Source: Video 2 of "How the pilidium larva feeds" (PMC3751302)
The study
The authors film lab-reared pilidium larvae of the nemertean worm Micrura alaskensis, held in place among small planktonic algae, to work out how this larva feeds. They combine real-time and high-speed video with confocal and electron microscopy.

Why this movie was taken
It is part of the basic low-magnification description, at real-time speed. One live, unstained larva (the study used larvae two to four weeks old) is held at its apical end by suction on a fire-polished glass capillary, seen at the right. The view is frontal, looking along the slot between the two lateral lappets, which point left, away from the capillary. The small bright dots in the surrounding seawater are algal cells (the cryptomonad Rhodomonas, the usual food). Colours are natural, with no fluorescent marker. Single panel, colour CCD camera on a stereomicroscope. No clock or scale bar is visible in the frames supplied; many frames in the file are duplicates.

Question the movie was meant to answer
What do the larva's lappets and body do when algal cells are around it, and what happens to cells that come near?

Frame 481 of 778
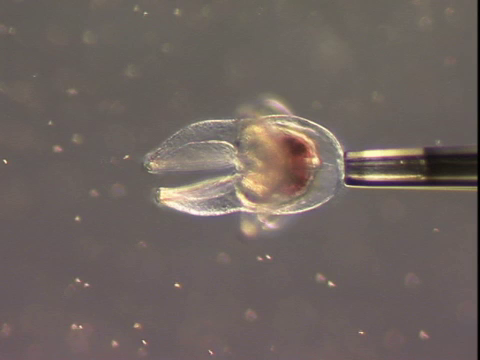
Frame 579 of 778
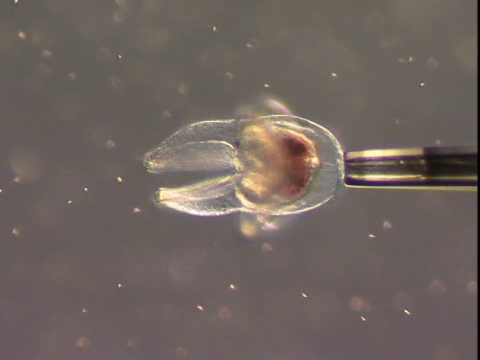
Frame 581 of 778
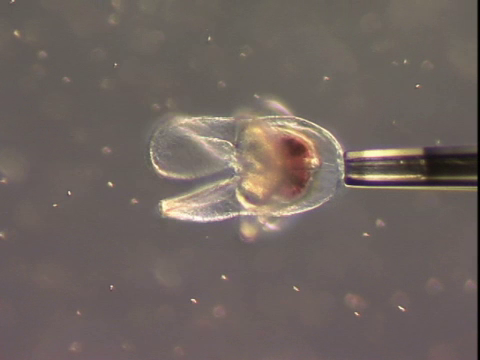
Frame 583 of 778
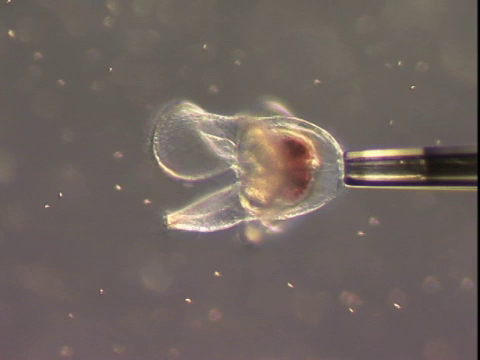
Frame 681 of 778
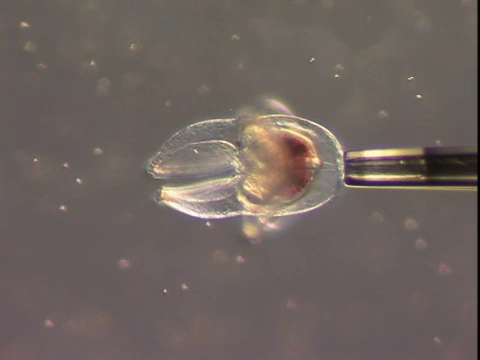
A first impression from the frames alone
Local flow reversal during a flare while algae farther out still stream away. Seen (notes 17-19): algae just beyond the lappets first lag, then move toward the apex as the lappets widen. Cells slightly farther out still leave, and one to two cells end up between the lappets by 599. Inference: lappet expansion draws in a local gulp against an unbroken ciliary outflow, so capture need not require the whole band to stop or reverse. A local ciliary arrest or reversal on the flaring lappet could add to it or replace it.

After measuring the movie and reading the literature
Larva's gulp reverses nearby flow; wider current slows
When this worm larva snapped a lappet wide open, algae just beyond the tips turned back toward it, clearly in one of the four flares filmed, while the current farther out kept its direction but slowed for about a second, which fits the gulp and the ciliary pause the authors already describe.

A pilidium held by its apex pumps water past its margins and out beyond its lappets. The first reader proposed that during the flare at 581-599 a local gulp draws algae in against an unbroken ciliary outflow.

What could not be tested comes first. The movie has about 15 distinct images per second and no resolved cilia, and nothing in it separates muscle from cilia. My measure of ciliary flicker in Video 6 rose after a flare instead of falling; it moved toward the slot side, as expected if the inner band starts, but it does not confirm a stalled primary band.

The local reversal is real in this flare. Three near-tip algae turn. One, leaving until 581, travels about 62 pixels back by 595 and then leaves again; another makes a shorter excursion; a third enters the slot. A fourth lies in the flared lappet from 589. The slot widens until 593-595, then narrows, matching the first cell's turn. In high-speed Video 4, segment 4, three of five followed cells turn within 4-8 frames of flare onset. It is not general: clear turning of escaping cells occurs in one of four flares here. At 223 two cells turn by only 3-4 pixels, and at 41 and 283 no tracked uncaptured cell turns. Video 3, in side view, has none clear in six events.

'Unbroken' is true of direction only. Both tracked wake cells keep leaving, but their steps shrink from 16-22 to 4-5 pixels. Relative to quiet flow at the same place, the wider current fell to 0.44 at 589 and was still 0.81 at 613. Eight of ten algae slowed at 580 (median 0.62), five of six at 41 (0.74), six of seven at 223 (0.78), and three of six at 283 (1.06). Fifty-three quiet comparisons gave 0.91-1.15. The fall reaches the upstream flanks, which brief suction does not readily explain, so I infer weaker pumping.

The paper supplies both halves: gulps that suck water between the lappets, and a primary band that weakens or stops on capture for up to a second except near the entry site (Fig 5C). Fig 4D,E show a captured cell pausing and then drawn in. Suction very probably contributes to this reversal; the band pause is the likelier cause of the slowing, with changed lappet geometry the main rival.

What is left as new is a small measurement from one larva: the out-in-out path of uncaptured cells and the depth of the slowing. A link between slowing and capture success is contradicted by flare 223, which slowed with no capture seen.

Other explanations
(a) Suction with cilia beating unchanged. For: reversal follows slot opening; total ciliary flicker in Video 6 did not fall. Against: current still 0.57 at 601 and 0.81 at 613, after the slot had largely narrowed. About 12%.
(b) Local reversed ciliary beat draws cells in. For: nothing measured. Against: the paper reports a stalled primary band and an outward-beating inner band. About 4%.
(c) Wider slowing is geometric: flared and contracted lappets point their cilia elsewhere. For: recovery (to 0.93 by 637) roughly accompanies return of body shape. Against: flare 283 also opens a lappet widely with no median slowing (1.06). About 25% as main cause of the slowing; not separable from the pause here.
(d) Algae jump or swim. Against: neighbouring cells change together in 1-2 steps. About 1%.
(e) Tracking, focus or frame artefact. Against: distinct frames, flat quiet windows (0.91-1.15), paths visible by eye. About 2%.
(f) Near-tip cells carried by retraction of the body. For: tips retract at the same time. Against: cells move faster than tips. Minor contribution likely.

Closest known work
PMC3751302 (opened; the source) is nearest: same suction gulp and ciliary pause. Left as new is only a measurement: the out-in-out path of uncaptured cells, and the depth and duration of the slowing. It cites the phoronid actinotroch hood (its refs 11, 12; not opened), which lifts to suck in a particle with water. PMC7017327 (opened by search terms; review of ciliary control): says pilidia use muscular lappet contractions to funnel algae and that a marginal nerve innervates the main band; no flow data in passages read. PMC6617912 (abstract only; nemertean peptide and larval ciliary swimming): not feeding flow. PMC7240303 (abstract only; flow reversals in suction-feeding fish larvae): similar in-and-out prey motion, different animal and mechanism.

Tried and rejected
Raw speed by fixed zone: confounded by position and by stationary detections on the body. Same flow pipeline on Video 3: noisy baseline (0.39-1.13), same-particle ratios 0.73-1.34 in 6 events, so inconclusive. Video 4 segment 3: 5 tracks, raw median 1.11, no slowing seen but not corrected for position; segment 4: ratio 0.8-0.87 after the flare versus about 1.0 late, no usable same-particle baseline, and one of 5 followed cells (82,293) did not slow. Video 3 near-lappet tracks: 0 clear reversals in 6 events. Video 6 flicker: total rose from about 5,700 to 8,700-11,000 (upper lappet) and from about 7,000 to 8,400-11,700 (lower), so it does not show a net stall. Automatic slot width fails after about 611. Capture or not was judged by eye, and deep out-of-focus captures could be missed.

